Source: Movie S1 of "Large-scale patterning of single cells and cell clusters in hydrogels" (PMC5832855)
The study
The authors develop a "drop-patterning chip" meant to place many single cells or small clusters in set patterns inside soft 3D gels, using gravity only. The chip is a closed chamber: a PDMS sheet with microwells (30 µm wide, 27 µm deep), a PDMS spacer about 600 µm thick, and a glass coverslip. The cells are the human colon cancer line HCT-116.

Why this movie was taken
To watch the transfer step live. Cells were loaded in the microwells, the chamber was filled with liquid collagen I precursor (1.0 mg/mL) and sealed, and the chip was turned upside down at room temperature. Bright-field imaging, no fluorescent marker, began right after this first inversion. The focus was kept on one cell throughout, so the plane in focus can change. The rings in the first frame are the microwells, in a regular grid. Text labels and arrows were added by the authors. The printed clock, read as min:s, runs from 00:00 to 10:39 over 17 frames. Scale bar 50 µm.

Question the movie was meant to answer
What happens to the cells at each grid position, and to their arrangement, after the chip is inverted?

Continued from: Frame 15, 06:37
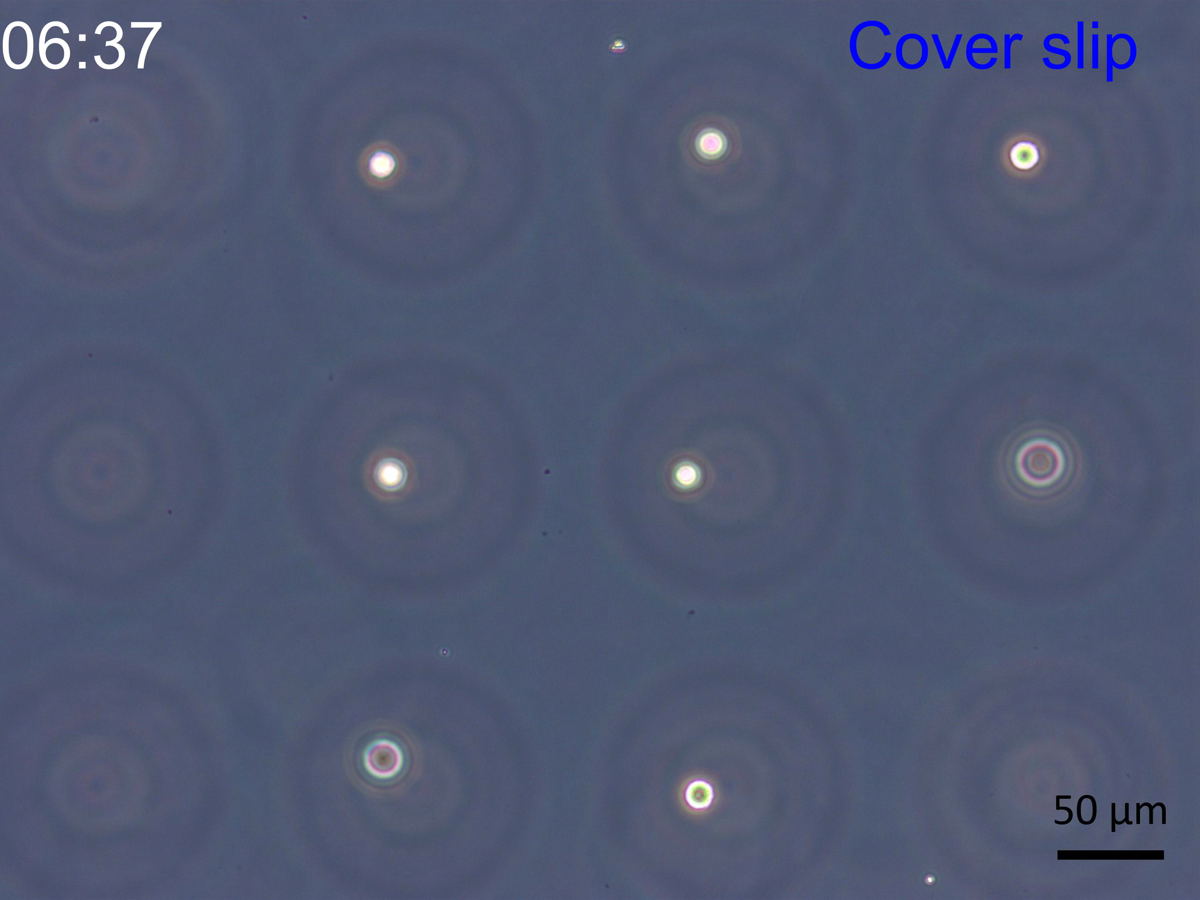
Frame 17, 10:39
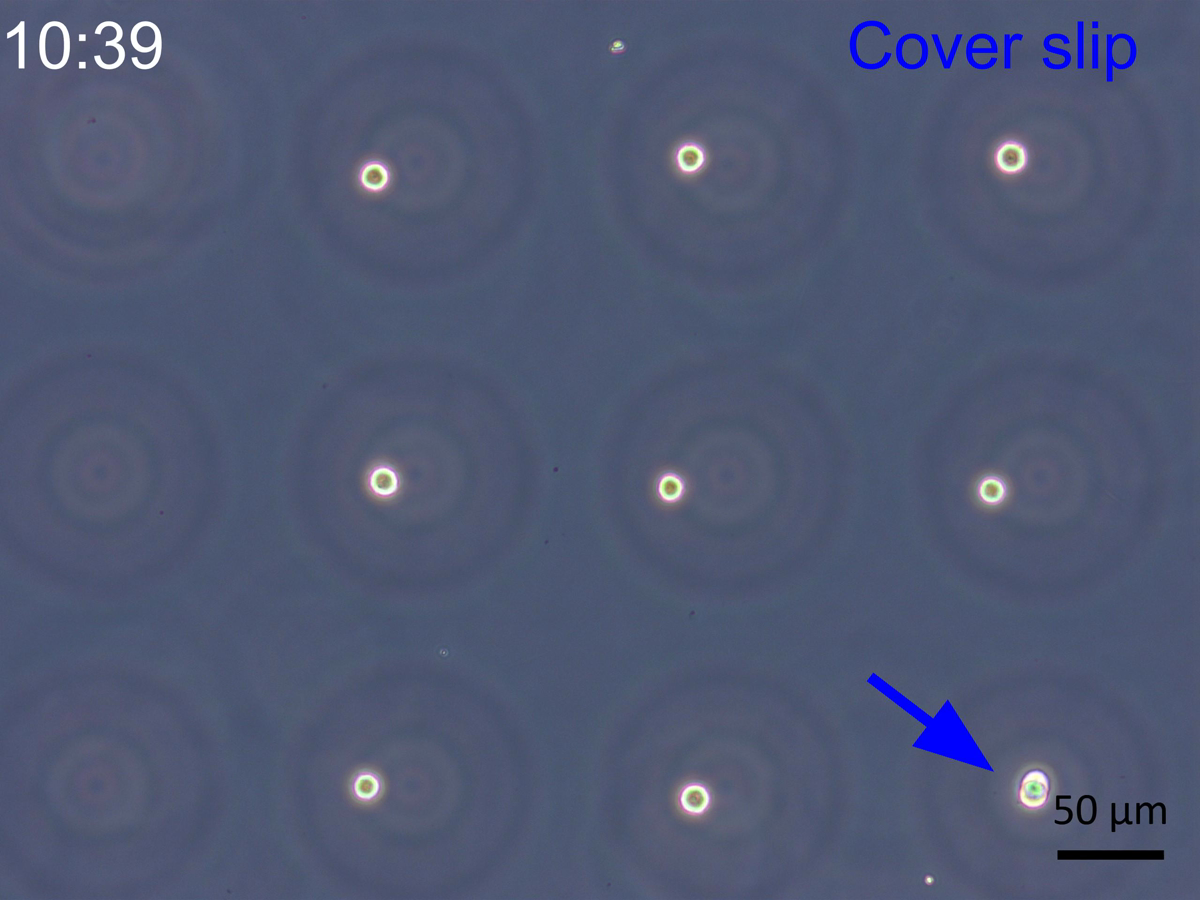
All eight singles now rest on or very near the cover slip, sharply rimmed together. Six share that focus by 08:18 alongside the followed cell; the middle-row fourth-column cell arrives later. In this common focus the two slowest cells are the smallest, about 12 µm across against roughly 14 µm for the two leaders, as expected when settling speed rises with size. The followed cell shifts only about 3 µm after 06:37, whereas the two laggards travel about 15 and 27 µm toward the first column and bottom row, so flow moves cells mainly while they are suspended.

The arrowed bottom-row, fourth-column pair was delayed, not permanently held. At 08:18 it is a diffuse ring, still well above the cover slip and about 15 µm toward the top row and 15 µm away from the first column from its well. By 10:39 it is a compact doublet, still joined, having swung back about 18 µm toward the first column and 15 µm toward the bottom row. The late faller repeats the path of the singles, so the recirculation probably persists and depends on depth. The other pair has not appeared and probably remains in its well.

Singles end roughly 15–28 µm off their wells but keep the grid. Collagen stayed fluid enough for these late arrivals; suspending cells in 3D would probably require another inversion before gelling.

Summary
Rounded, suspended HCT-116 cells behave as passive particles: gravity pulls them from the inverted wells through liquid collagen to the cover slip. At 00:00, eight wells hold singles, two hold pairs and two are empty. Singles are already separating in depth from the pairs by 00:54 and sink at unequal speeds; the two slowest are also the smallest, about 12 µm against roughly 14 µm for the two leaders. Through 02:23 all singles drift toward the top row. At 04:40 the leading cell has reversed while laggards have not, and by 06:37 all singles move toward the first column and bottom row, as expected for slow recirculating liquid. The leader reaches the cover slip by about 06:37, averaging roughly 1.5 µm/s; six other singles share its focus by 08:18, and the last is in focus at 10:39. Both pairs lag from the start. One, probably released by a few minutes in, is still high at 08:18 and arrives joined by 10:39. The first-column pair never comes into focus at the cover slip.

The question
After inversion, nine of ten occupied positions deliver their contents to the cover slip: all eight singles and one pair. The empty positions stay empty. The grid survives, because each single ends about 15–28 µm from its well against roughly 150 µm spacing, mostly in a shared direction. The movie answers this clearly for the singles and the arriving pair; 00:00 and 10:39 show start and end, and 04:40 and 06:37 show the drift. It answers only partly for descent speed and release time, because only one focal plane is seen. This movie alone leaves the first-column pair's fate open, but the authors' focus series of the same chip (Movie S2) shows it still sharp inside its well. Final 3D suspension and gelation are not shown here; Movie S2 shows the eight singles and the delivered pair suspended between cover slip and wells.

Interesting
1. The arriving pair lands only about 3 µm from its well, but not because it fell straight. At 08:18 it lay about 15 µm toward the top row and 15 µm away from the first column, then swung back by about 23 µm. Minutes earlier the singles went out and back in the same directions, so the flow probably persists and depends on depth, and the small final offset is largely cancellation. The swing is clear, its cause uncertain; thermal convection is one guess. Tracer beads tracked in depth, with and without temperature control, would test this.

2. Both pairs were delayed, whereas every single left early, and one pair never left. Two cells may wedge or touch more PDMS, outweighing their expected faster sinking. With only two pairs, confidence is low. Comparing release times for many pairs in wider or non-adhesive wells would separate wedging from adhesion.

3. The pair is still joined after its fall, although its outline is more compact and overlapping at 10:39, as if tipped; Movie S2 again shows two joined cells. Junctions such as E-cadherin, or incomplete division, could hold it together. Confidence is high that it stayed paired, low on the mechanism. Calcium removal or E-cadherin blocking, plus membrane and midbody labels, would distinguish these.

